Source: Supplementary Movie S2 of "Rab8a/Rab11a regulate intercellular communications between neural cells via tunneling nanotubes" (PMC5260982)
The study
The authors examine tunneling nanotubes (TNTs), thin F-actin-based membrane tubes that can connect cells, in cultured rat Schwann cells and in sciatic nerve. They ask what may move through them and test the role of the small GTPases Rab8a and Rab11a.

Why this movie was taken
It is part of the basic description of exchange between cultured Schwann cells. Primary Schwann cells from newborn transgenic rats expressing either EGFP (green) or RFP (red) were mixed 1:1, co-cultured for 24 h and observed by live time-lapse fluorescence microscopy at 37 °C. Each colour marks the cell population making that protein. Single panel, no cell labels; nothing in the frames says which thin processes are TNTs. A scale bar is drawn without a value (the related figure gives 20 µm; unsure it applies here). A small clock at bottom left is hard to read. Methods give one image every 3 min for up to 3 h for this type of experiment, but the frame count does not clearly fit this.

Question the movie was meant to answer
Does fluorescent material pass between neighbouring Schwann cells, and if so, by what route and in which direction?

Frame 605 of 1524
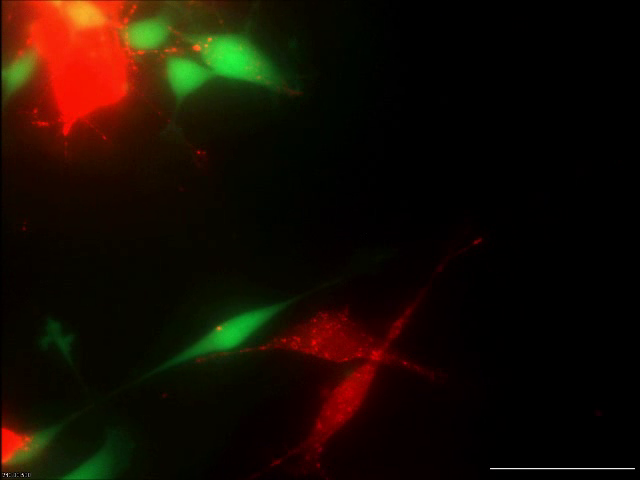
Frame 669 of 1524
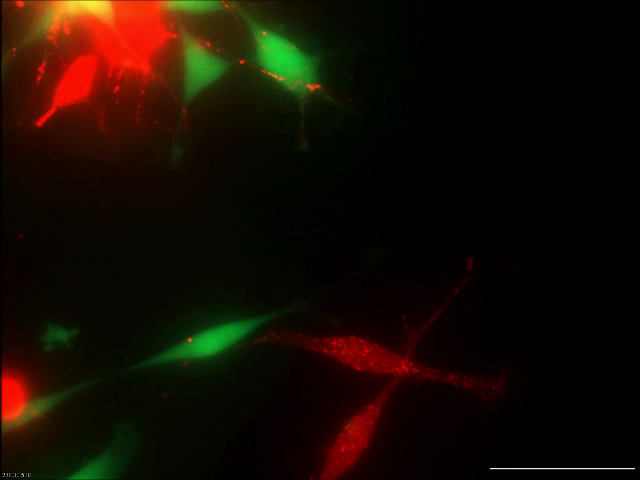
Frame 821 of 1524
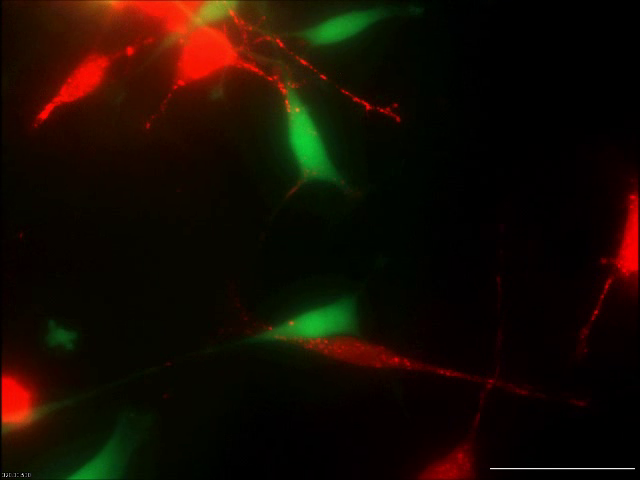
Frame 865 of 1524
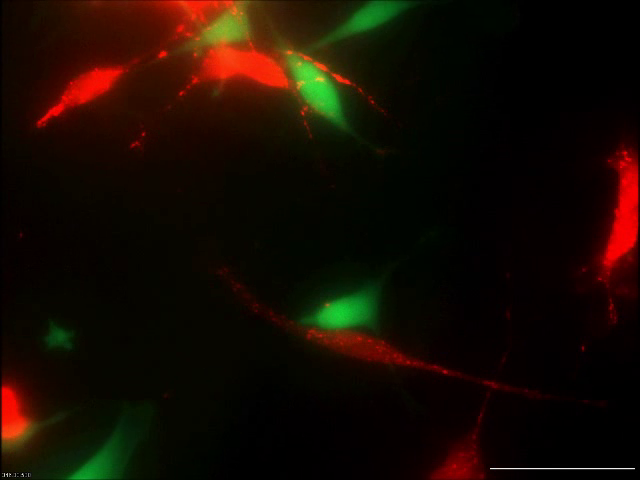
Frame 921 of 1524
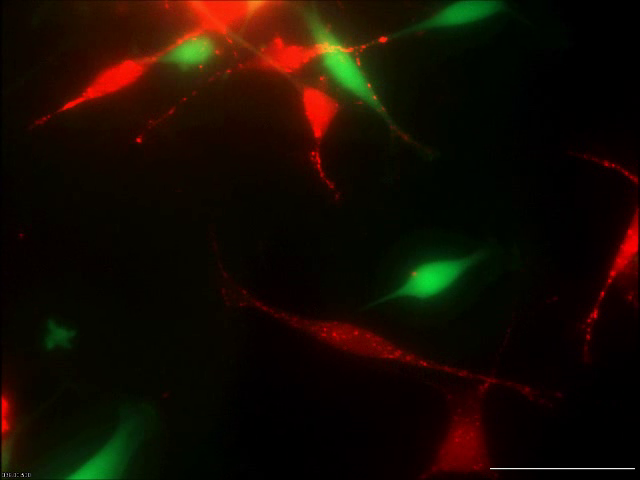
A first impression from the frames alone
A process ending appears to become a cell fragment that changes shape, contracts and disappears. Seen: a broad EGFP ending on a thin stalk stays at nearly the same place from early in the movie. The stalk is faint at 605-609 and not visible by 652. The lobed piece then changes outline, shrinks by about 1125 and is almost gone by 1317, before the intact EGFP cells fade strongly. Established: anucleate fragments of some cells can remain motile. Inference: a strongly adherent lamella was left behind and ran on its own actin and energy supply until it failed. It could be a natural cytoplast and a source of cytoplasm for neighbours.

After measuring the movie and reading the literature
A cut-off Schwann cell tip fades away
In one event, the stuck tip of a Schwann cell process broke off, sat in place as a small star-shaped piece that kept its green protein for about 500 movie frames, then let go, rounded up and lost its fluorescence while three intact green cells nearby stayed visible.

What cannot be tested comes first: no nuclear, membrane, actin or viability marker was used, so 'anucleate', 'sealed', 'adherent' and 'died by leaking' are inferences from one event.

The observation holds. A process of the lower EGFP cell ends in a broad lamella. As the cell withdraws, the neck becomes thread-like by 541-559; by 589-604 the link to the parent is gone, leaving a tail. A stalk test that finds the tail clearly at 574-622 falls to background by 661-682 and stays there to 1000.

The piece then has three phases. It draws in: half-maximum area falls from about 1066 to 358 px. It sits still as a star: its centre varies by about 1 px until 1040, and total EGFP is constant from 660 to 1150. At 1050-1080 it swings and rounds, and from about 1155 its EGFP falls to nothing by about 1310-1320. Between 1165 and 1249 it lost 71% while a brightness-matched EGFP cell gained 11%; over 1141-1249 it lost 76% against 7% in a bright cell. One measurement runs against a perfectly selective loss: the lower cell lost 34%, though it also moved and its peak fell only 17%. Defocus is unlikely as the main cause because the spot barely widens, but release precedes the loss, so it may contribute. The decline is slow and pauses, which does not suit a single tear.

The interpretation is weaker. Arms at fixed angles for about 400 frames suggest a pinned remnant. Yet the comparison with one intact lamella is mixed: clearly different in 660-760 (0.64 against 1.21 at lag 30) but close in 760-860 (0.38 against 0.46), and flicker exceeds compression noise. Self-driven motion is therefore not shown and not excluded. Giving cytoplasm to neighbours has no support: no labelled cell touches the piece as it fades.

Of two isolated pieces noticed, the RFP one kept its signal to the end; S1 gave no clear example in the frames sampled.

The passages read in the source paper and its Figures 1 and 2 do not show this. The nearest opened paper reports process retraction in cultured Schwann cells; failed rear release, leaky migrasomes and cytoplasts are related. This is one well-resolved case of a known kind. Time units are inferred from a barely legible clock.

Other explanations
1. Still joined by a sub-visible thread (0.07). Against: stalk contrast at noise level from 682 in the same test that finds it at 574-622; free swing at 1050-1080. For: widefield 8-bit compressed video cannot exclude a thread.
2. Lift-off or defocus as the sole cause of loss (0.12). Against: peak falls about fivefold while half-maximum area rises about 1.3-fold. For: rounding and release come before the loss, and a very wide halo would be lost in compression.
3. Bleaching or channel fade as the main cause (0.03). Against: a brightness-matched cell gained 11% while the fragment lost 71%. For: the lower cell fell 34%, but it also moved and changed shape, and its peak fell only 17%.
4. Uptake or acid quenching (0.1). Against: no labelled cell in contact. For: an unlabelled cell is not excluded, and acid quenching inside the piece would look the same.
5. One sudden tear (0.1). Against: the loss is slow and pauses near 1186-1207; gradual leak or proteolysis fits better. This also weakens 'membrane failure'.
6. Small dying nucleated cell (0.05). Against: it starts as a thin dim ending; no nuclear dye.

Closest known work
Nearest opened: PMC3522601 (selected passages): cultured Schwann cells whose trailing process retracts, even disappears. Same cells and migration; the passages read describe no severed surviving piece. What is left as new is only the recorded course of one severed tip.
PMC7842913 (selected passages): Bartonella BepC causes failed rear release, elongation and fragmentation; same mechanical route, but effector-driven and not Schwann cells.
PMC9786993 (selected passages; review): migrasomes left on retraction fibres can rupture or leak; same fate, but vesicles rather than a lobed process ending.
PMC12341899 (selected passages): enucleated cells and cytoplasts migrate; same lack of nucleus, but made artificially and moving.
PMC5206284 (abstract only): modelled lamellipodial fragments, still or moving. PMC4552846 (abstract only): microneedle-cut Dictyostelium fragments that bleb.

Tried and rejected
Motility as a firm claim: neither shown nor excluded. The 1050-1080 burst as new protrusion: the whole piece swings and rounds, so release fits better, but the two were not separated by a test. First RFP measurement used a wrong window (discarded); the repeat mixes in another structure before about 1350, so only the plateau 1348-1513 (18.6-21.2k) is used. Bleaching control with a near-saturated right cell alone was too weak; replaced by a brightness-matched cell. Cell A moves across its window and was not used. Thin ridges in S1 at 813-843 change quickly and look like ruffles.

